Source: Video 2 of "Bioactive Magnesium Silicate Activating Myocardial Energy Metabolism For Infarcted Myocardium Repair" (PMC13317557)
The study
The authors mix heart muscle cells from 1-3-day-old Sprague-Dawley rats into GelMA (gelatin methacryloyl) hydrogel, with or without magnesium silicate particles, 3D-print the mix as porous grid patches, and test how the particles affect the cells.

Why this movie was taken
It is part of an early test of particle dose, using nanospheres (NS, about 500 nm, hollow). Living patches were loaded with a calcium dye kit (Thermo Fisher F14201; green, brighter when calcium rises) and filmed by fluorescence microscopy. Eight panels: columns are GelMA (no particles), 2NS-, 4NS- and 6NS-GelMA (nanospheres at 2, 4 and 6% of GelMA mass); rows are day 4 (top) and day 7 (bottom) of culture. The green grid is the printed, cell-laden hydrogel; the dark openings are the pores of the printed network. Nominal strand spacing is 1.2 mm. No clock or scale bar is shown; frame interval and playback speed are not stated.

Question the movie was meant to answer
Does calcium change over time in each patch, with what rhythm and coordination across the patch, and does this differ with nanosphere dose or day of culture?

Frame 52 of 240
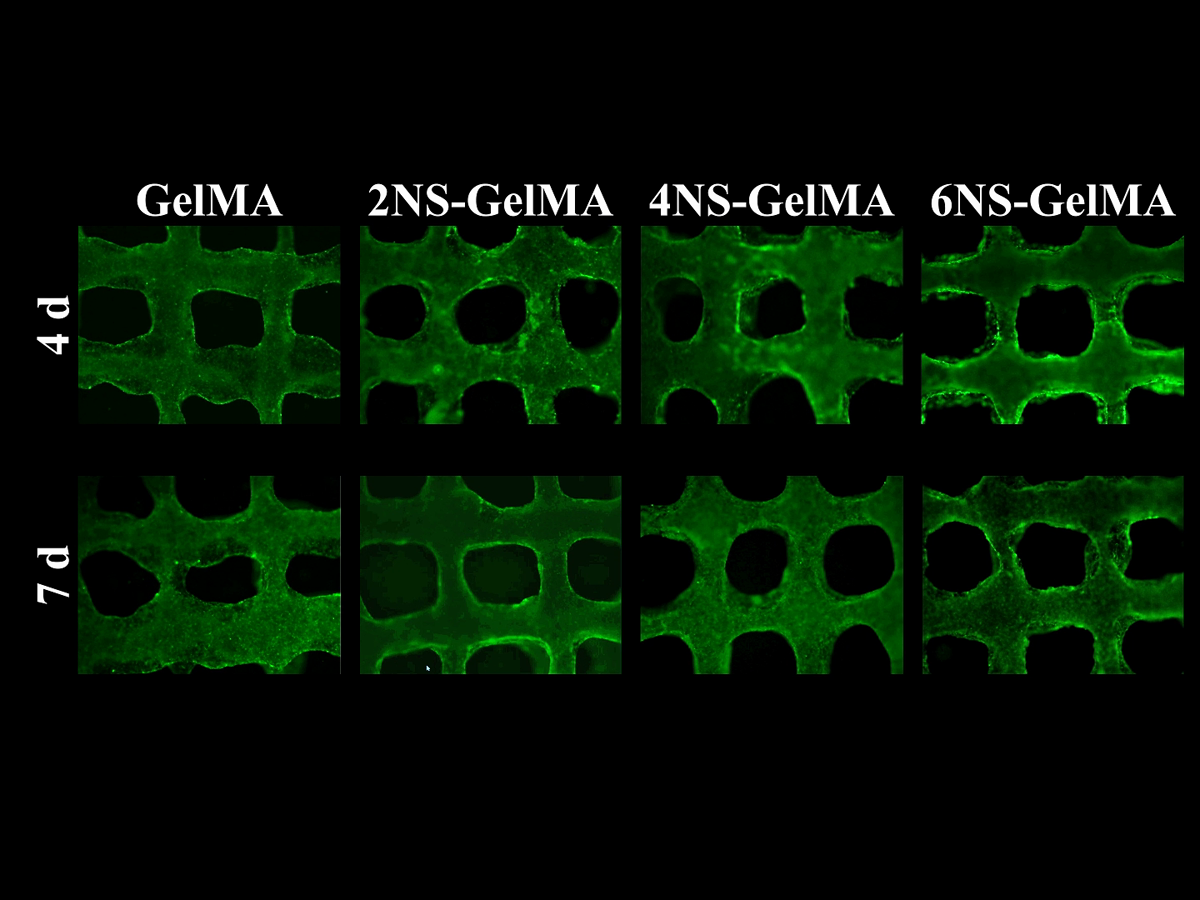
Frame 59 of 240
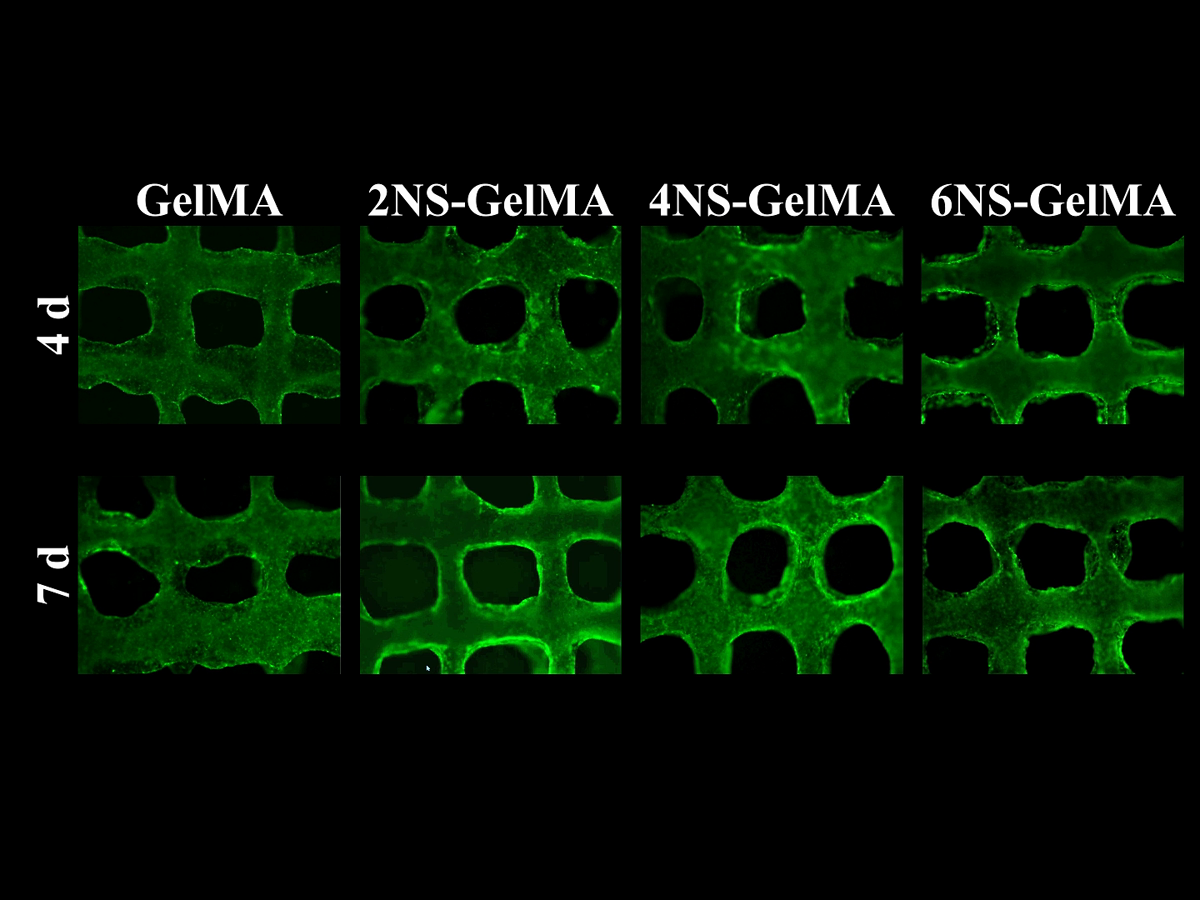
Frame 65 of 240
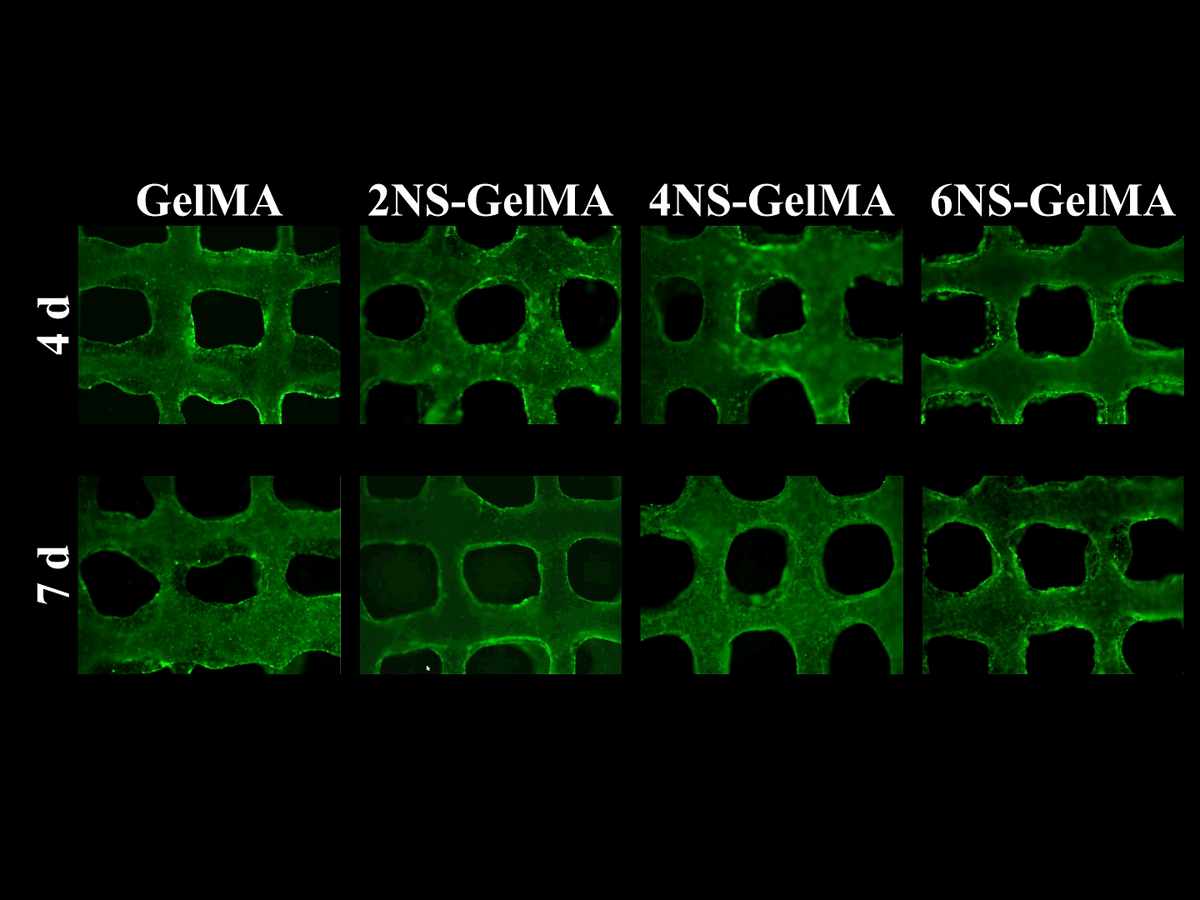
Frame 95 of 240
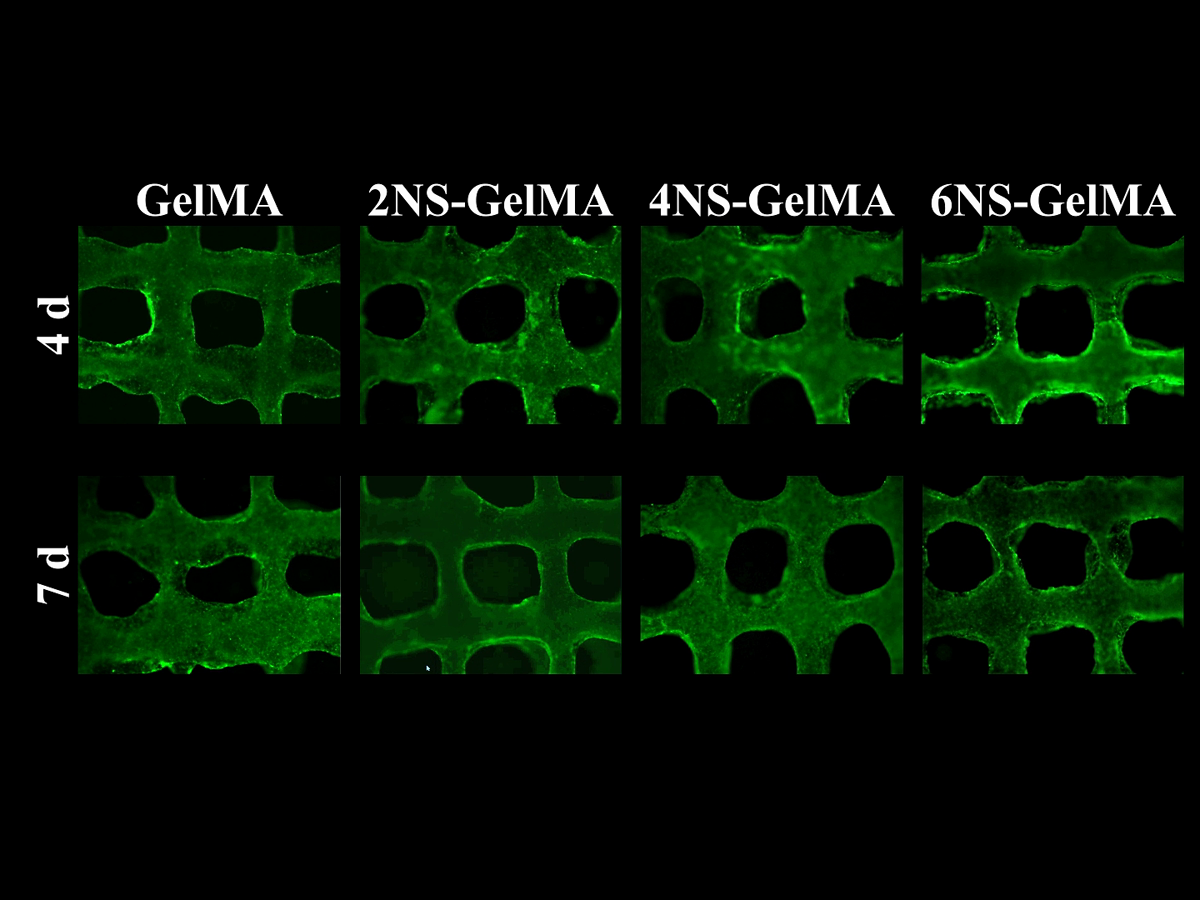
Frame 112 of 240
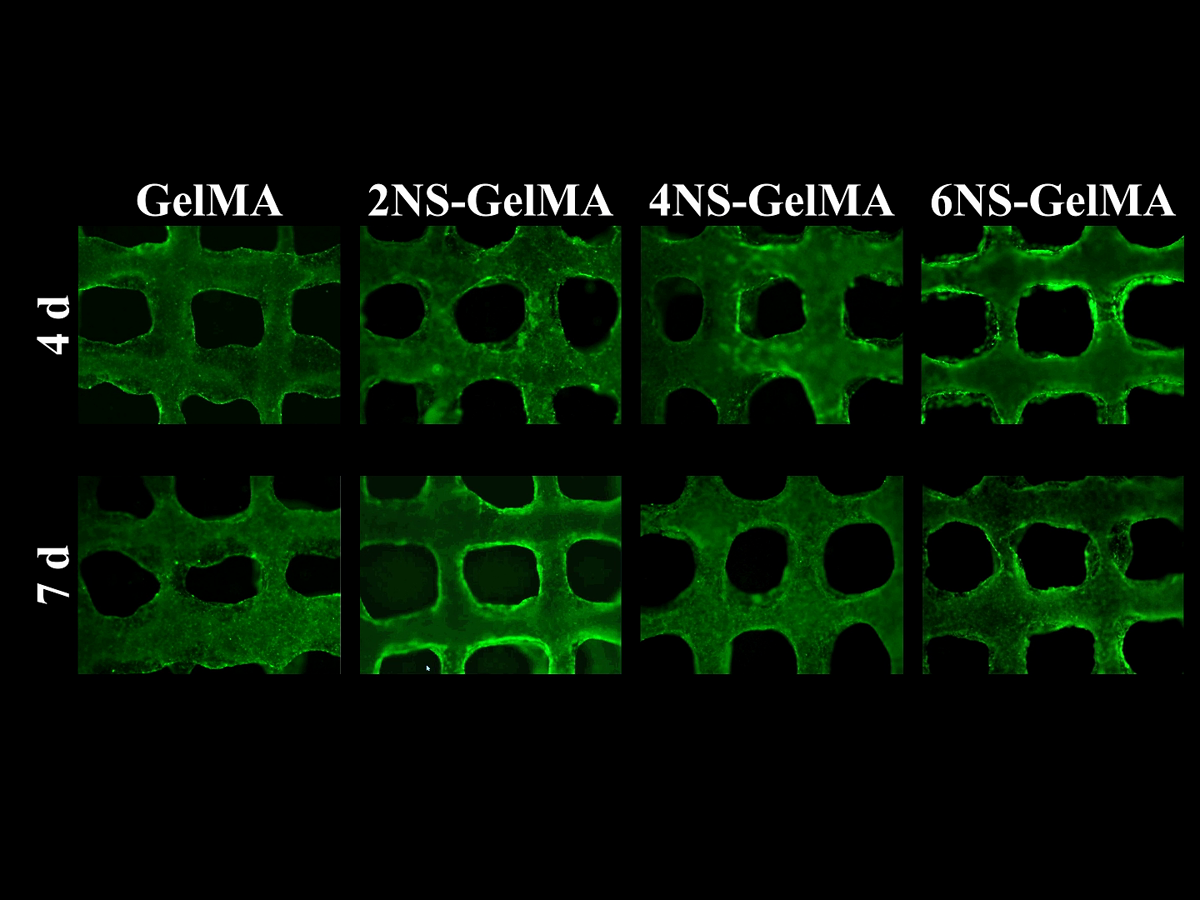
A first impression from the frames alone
Calcium fronts seem to stop at a visible curved seam between printed strands. Seen: the close-up shows a sharp arc across this connecting strand in every frame, including rest. When the lower strand fires alone (95-96, 176-178), its node is bright up to about this arc and the strand above stays low. When the upper region fires later (110-117, 191-192), the strand above the arc is bright while the node below drains. Inference: the arc may be the junction between stacked filaments, and too few cell contacts across it could create the weak link that the notes inferred without locating. Known: conduction slows or fails where few gap junctions cross an interface or a small source meets a large load. The first wave (14-21) did reach both sides, so any block would be conditional.

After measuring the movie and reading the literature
Neighbouring heart-gel strands fire apart at a seam
In one printed heart-muscle patch, two neighbouring strands fired at different moments and the border between them lay on a visible curved edge, but only one beat cleanly tested whether the signal could cross it, and it did not.

First, the limits. Nothing here tests cause: no pacing, staining or depth images exist for this field, and Figure S3, which plots this experiment, could not be opened. Only one beat is a clean test of crossing.

In the day-4 patch with 6% nanospheres, two neighbouring printed strands fire at different moments: the lower four times, the upper three. A pixel map of the two rhythms puts their border within about 1 pixel, on average, of a curved bright line visible at rest on the right connecting strand. The reader's observation is right. Because the line itself fires with the lower strand, it is best seen as that strand's active edge.

The clean test is the lower beat at frames 91-94. The upper strand had last fired about 70 frames earlier. The arc rose by 74% of its range while the edges just above it changed by less than 1%, within noise. Other beats count for less. In the fourth, the edges also stayed flat, but the far ends of the upper strand were already starting. In the second, the upper strand was still recovering. Upper firings never met a clearly rested lower strand that stayed silent, so block downward is untested.

The reader thought the first wave had passed the arc, making the block conditional. In four of four lower beats, including that one, the left node leads the arc, so passage at the arc is not supported. A link outside the view remains possible: all three upper beats fall within about 12 frames of a lower beat. Other measurements also count against a clean block: the upper node near the arc rose 3-5% during lower beats, the dim mid-strand rose about 8% of its small range, and upper signal runs up to 20 pixels past the arc on the left wall. Stray light may explain the small rises but was not tested.

A second patch, day-4 2IR, has a strand border without a clear arc. Three of three lower-only beats left the tissue above within 2.5% of baseline, and two upper beats left the tissue below within 3.3%. But upper beats at 167 and 220 were followed by lower ones within about 4-9 frames, so coupling there may also be intermittent. Across panels, borders do not follow visible ridges.

The passages read speak of synchrony in the other day-4 patches and name no seams. The nearest opened paper shows delayed calcium spread across a printed cardiac scar. What is left is one measured local example, useful as a caution when a whole patch is called synchronous.

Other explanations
1. Conditional, slow or remote coupling, about 0.3. For: 3 of 3 upper beats occur near a lower beat, and the upper beat follows beat 3 by about 10 frames and beat 4 by about 2. Against passage at the arc: upper firing starts at its far ends and lower beat 1 has the same left-first order as beat 3. The first reader's claim that wave 1 passed the arc is not supported, but a left-side link outside the view is not excluded.
2. Focus or overlapping depth alone: under 0.05 for the timing; about 0.4 for the sharp look of the arc and the overlap at the left wall. Not tested.
3. Refractory tissue: likely enough for both late upper firings and for lower beat 2, so those cannot count as block. Unlikely for beat 3.
4. Source-sink mismatch: about 0.15 as contributor. Failure was seen from wide node into narrow strand, the easier direction; the other direction had no clean test.
5. Motion, bleaching or splicing artefact: under 0.02; motion 0.2 px or less, traces return to baseline.

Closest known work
Nearest opened: PMC7854667, bioprinted human cardiac spheroid rings: low calcium flux in a printed scar and delayed activation across it. Same: a local interface impairs spread in a printed construct. Differs: deliberate scar, delay, spheroids.
PMC12477673 (opened): engineered tissue in rabbit heart with intermittent entrainment and no functional gap junctions detected. Same: adjoining active tissues weakly linked. Differs: graft and host.
PMC10693443 (opened): printed strips with separate contracting clusters on day 1, synchronous by day 7. Same: early asynchrony. Differs: no grid or seam.
Abstract only: PMC5929561 (fused cardiac spheroids), PMC3123623 (myocyte networks joined by fibroblasts).
Left as new: only the local match of a firing border to a visible edge on one connecting strand of an extrusion-printed grid, in one patch. Searches cover openly licensed titles and abstracts.

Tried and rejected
General seam rule: rejected. Across 12 panels the rank correlation between local decorrelation and resting ridges was -0.18 to 0.35, and -0.06 in the 6NS panel itself, although its most decorrelated 5% of pixels were more ridge-like (0.031 v 0.014). The test is weakened by pore rims and inactive tissue. Three-group clustering of 22 panels: other day-4 patches (GelMA, 4IR, 4NS) also hold separately timed regions, with borders that often cut nodes or strands; three groups were imposed, and day-4 2NS is noise-like.
Wave 1 crossing at the arc: not supported. My earlier wording that strands are separate units in both directions was too strong: only 1 beat is a clean test. No distances in micrometres: no scale bar in the movie.

